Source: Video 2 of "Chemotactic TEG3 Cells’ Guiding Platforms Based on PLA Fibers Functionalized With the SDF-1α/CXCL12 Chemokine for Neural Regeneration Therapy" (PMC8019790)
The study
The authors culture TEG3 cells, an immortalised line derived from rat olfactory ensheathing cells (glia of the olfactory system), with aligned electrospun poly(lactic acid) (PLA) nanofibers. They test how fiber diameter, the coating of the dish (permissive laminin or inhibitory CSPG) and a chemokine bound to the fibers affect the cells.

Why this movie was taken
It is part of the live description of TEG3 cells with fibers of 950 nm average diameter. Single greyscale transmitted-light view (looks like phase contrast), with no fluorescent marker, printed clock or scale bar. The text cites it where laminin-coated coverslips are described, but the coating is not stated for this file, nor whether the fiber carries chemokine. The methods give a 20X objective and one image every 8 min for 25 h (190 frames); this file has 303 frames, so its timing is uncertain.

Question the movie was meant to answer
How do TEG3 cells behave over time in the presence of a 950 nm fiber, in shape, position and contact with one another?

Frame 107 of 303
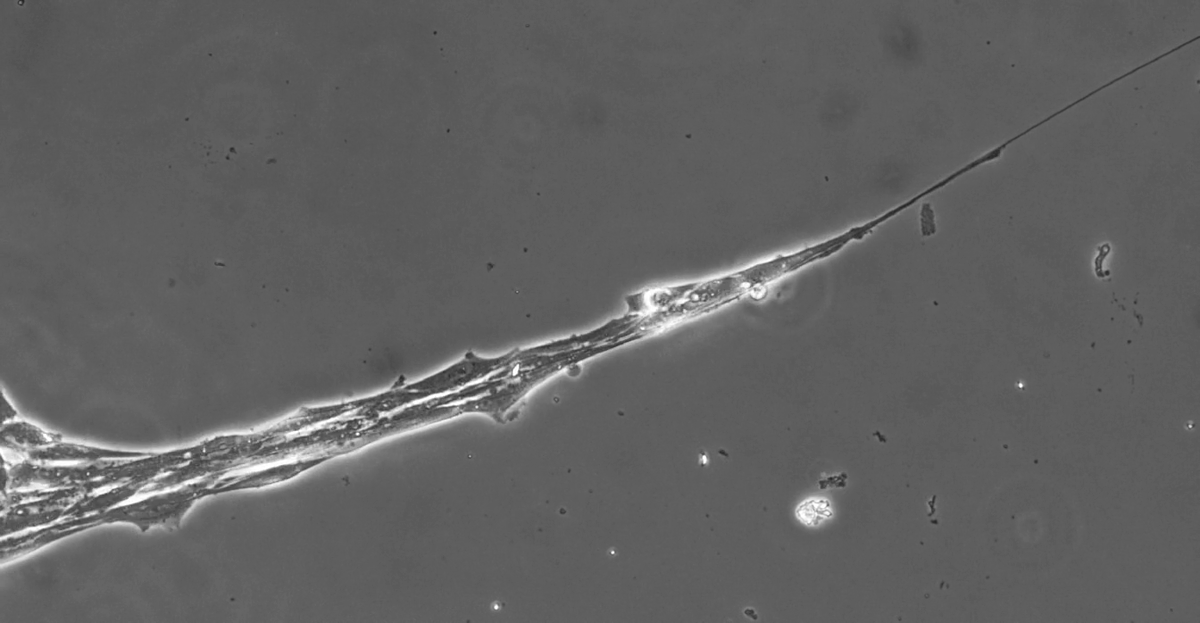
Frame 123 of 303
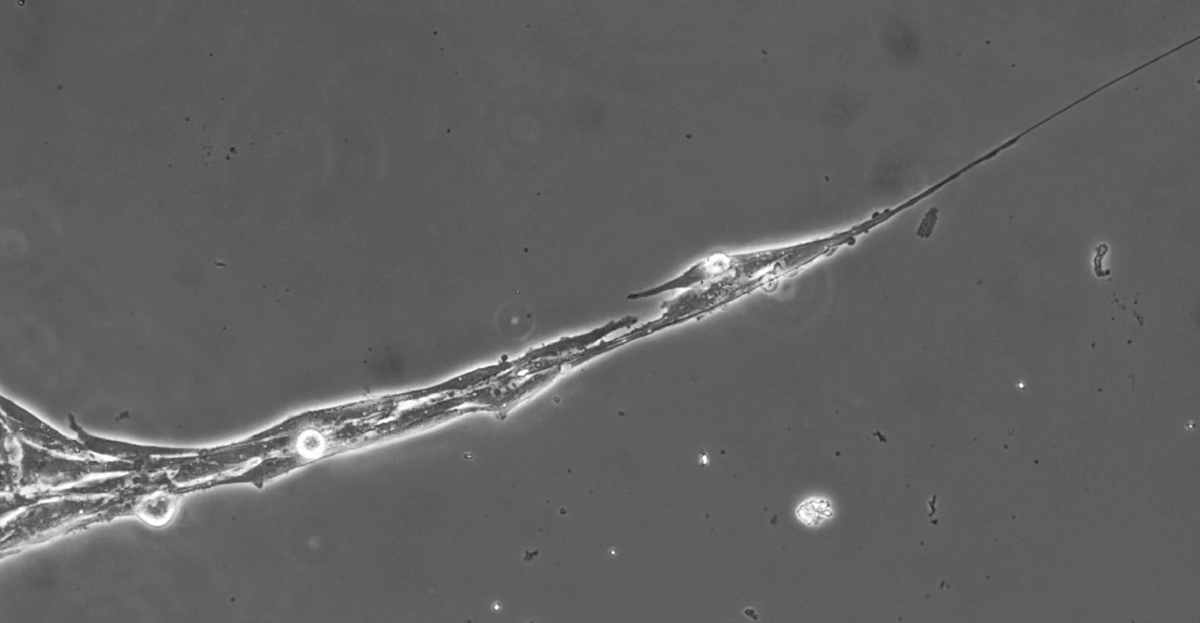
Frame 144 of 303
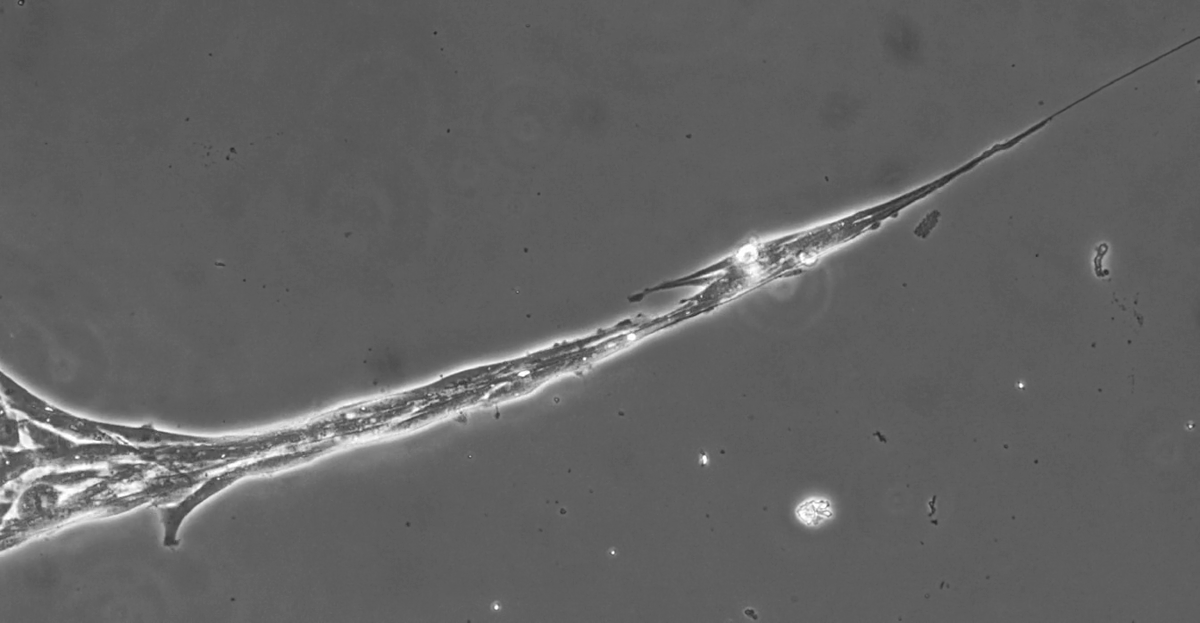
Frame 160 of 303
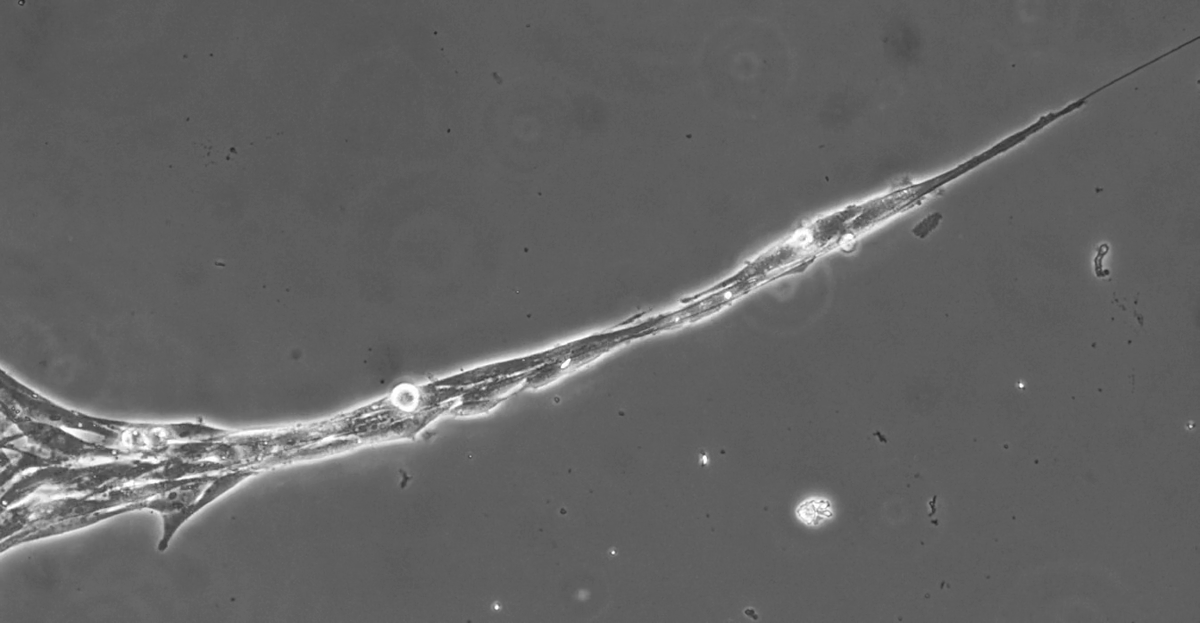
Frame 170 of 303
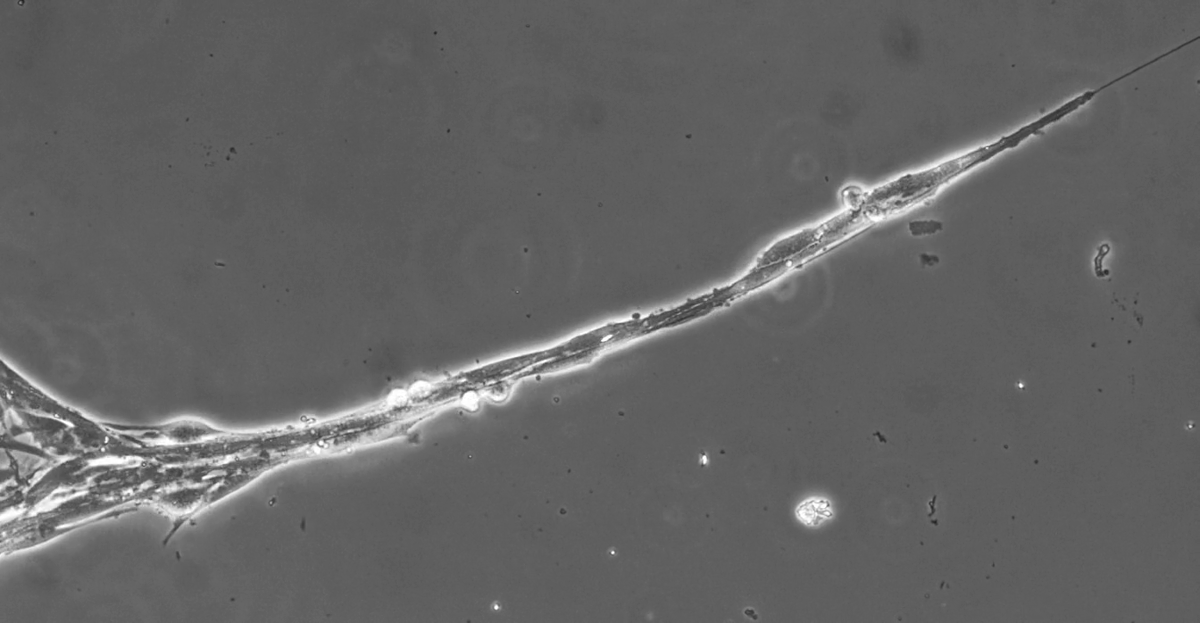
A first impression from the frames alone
One adhesion site on the dish is occupied, emptied by mitosis and refilled, and may predate the anchor itself. Frames: a pointed protrusion is already near this site at about frames 95-113. The local cell rounds at 123 and divides. By 139 a process again reaches the dish there. At 173 the cell in the anchor rounds and divides, leaving a strand to the foot, and by 184-196 the base is refilled. The foot remains to 303 through a ragged/concave cycle. So the site may survive two mitoses, one more than my notes credited. The foot also looks slightly farther out after about frame 182 than at 147-164, so 'fixed' may hide one outward step. Established: daughters can re-spread along retraction fibers into the mother's footprint. Inference: residual adhesions or deposited matrix make this a reusable site on a dish the cells otherwise barely use.

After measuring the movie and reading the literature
Cord's dish anchor moves outward between cell divisions
A foot that one cord of glial cells plants on the dish looks like a fixed spot that survives two cell divisions, but it vanished at the first division, was rebuilt and extended farther out, stayed attached through the second, and crept outward with partial retreats.

A cord of TEG3 glia grows along one fiber and, at its broad rear, puts a pointed foot on the dish. The first reader proposed one adhesion site, used, emptied by mitosis and refilled twice, perhaps because the dish remembers it. What holds the foot cannot be tested here: there is no membrane, adhesion or matrix label, and only one such foot was followed.

After registration to fixed dish marks, the events are real but the single site is not. A cell ruffles over the margin at frames 94-119, reaching about y 525-535. It withdraws by 121, rounds and divides, and in 10 of 10 frames (121-130) nothing visible joins that place. At 131 a cell of the new pair pushes a knob out within about 5-10 px of the last contact, then carries on to y 546 by 138 and about 549 by 158. This fits a daughter re-spreading where its mother lay; faint retraction fibres could have helped.

The second division differs. The cell over the foot rounds at about 169-173 and divides by 178, yet a dark strand to the foot is visible by eye in 18 of 18 frames, 167-184. Its tip advances about 13 px while the upper cell is round, and at 179-184 it runs into a separate process on the right margin. The automatic continuity test broke in several of these frames because the halo lightens the strand. So the foot was emptied at one of two mitoses. That a neighbour held it the second time is inferred; a retraction strand of the dividing cell remains possible.

The foot then reaches about y 570 by 184, retreats partly at 201-207, returns, reaches about 576-580 after 260 and ends near 570-575. Sideways it stays within about 20 px, but it lies 40-50 px farther out than the first contact. The reader's suspicion of hidden outward movement was right and understated.

Four other rounded cells in the cord left no lasting foot (0 of 4), so division alone does not explain why one forms here. A scratch is unlikely: no focused mark lies there, and the nearby dark patch is mostly camera-fixed.

The other two movies show no comparable anchored cord. The source paper uses this movie for collective migration; I found no mention of mitosis or this foot in the passages and figures viewed. Daughters reoccupying the mother's footprint, and cells extending past deposited footprints, are known. What remains is one modest example of an anchor possibly shared between cells. Membrane mosaics would settle who holds it.

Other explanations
1. Retraction fibres or residual adhesions too faint to see guide the daughter back at 131 (about 35%; can coexist with the best reading). For: established in adherent cells. Against: none visible in 10 frames; the tip goes past the old contact.
2. Strand at the second mitosis is a thick retraction strand of the dividing cell (about 25%). For: it touches the round body at 172-174. Against: it thickens and extends during rounding and is continuous with the right-hand process at 179-184.
3. Deposited matrix makes a reusable site (about 10%). For: known in other cells; x stays constant. Against: the tip ends on dish not visibly touched before; no stain.
4. Dish scratch, debris or surface mark (about 5%). Against: no in-focus mark; dark patch mostly camera-fixed.
5. Drift or splice artefact (under 2%). Against: registered, no spliced frames.

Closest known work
Nearest: PMC7614879 (opened by passages). It states that mitotic cells keep retraction fibres and daughters re-spread along them into the mother's footprint; Ras-expressing MCF10A cells sever fibres and tend to escape the footprint. Same: re-entry after mitosis, then spreading past it. Differs: individual cells in culture, here a multicellular cord with no visible fibre.
PMC8257581 (opened by passages): MDCK cells deposit fibronectin and laminin footprints, reverse at the edge and overshoot it to enlarge the visited area. Same: return then overshoot. Differs: migrating cells, no division needed, deposit stained.
PMC10104879 (abstract only): mitotic cells lower matrix adhesion and strengthen adhesion to neighbours.
PMC4831794 (abstract only): olfactory ensheathing cells migrate on laminin via alpha7 integrin.
Left as new: only the possible neighbour-held, advancing foot, one event.

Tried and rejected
Phase correlation failed on a library argument, replaced by mark tracking. A first tip segmentation crashed; the second often misses the tip at 117-120, 134, 168 and 225-243, so those frames rest on sheets and kymograph. The lower-margin map shows the foot from about 132 but catches earlier points weakly, so it was not used to claim absence. The margin-trace medians mostly follow the halo before 137. The row-continuity test is halo-limited and did not confirm the strand in several frames where it is plain by eye. One of five comparison crops missed its cell. Dish defect and splicing were tested and rejected.

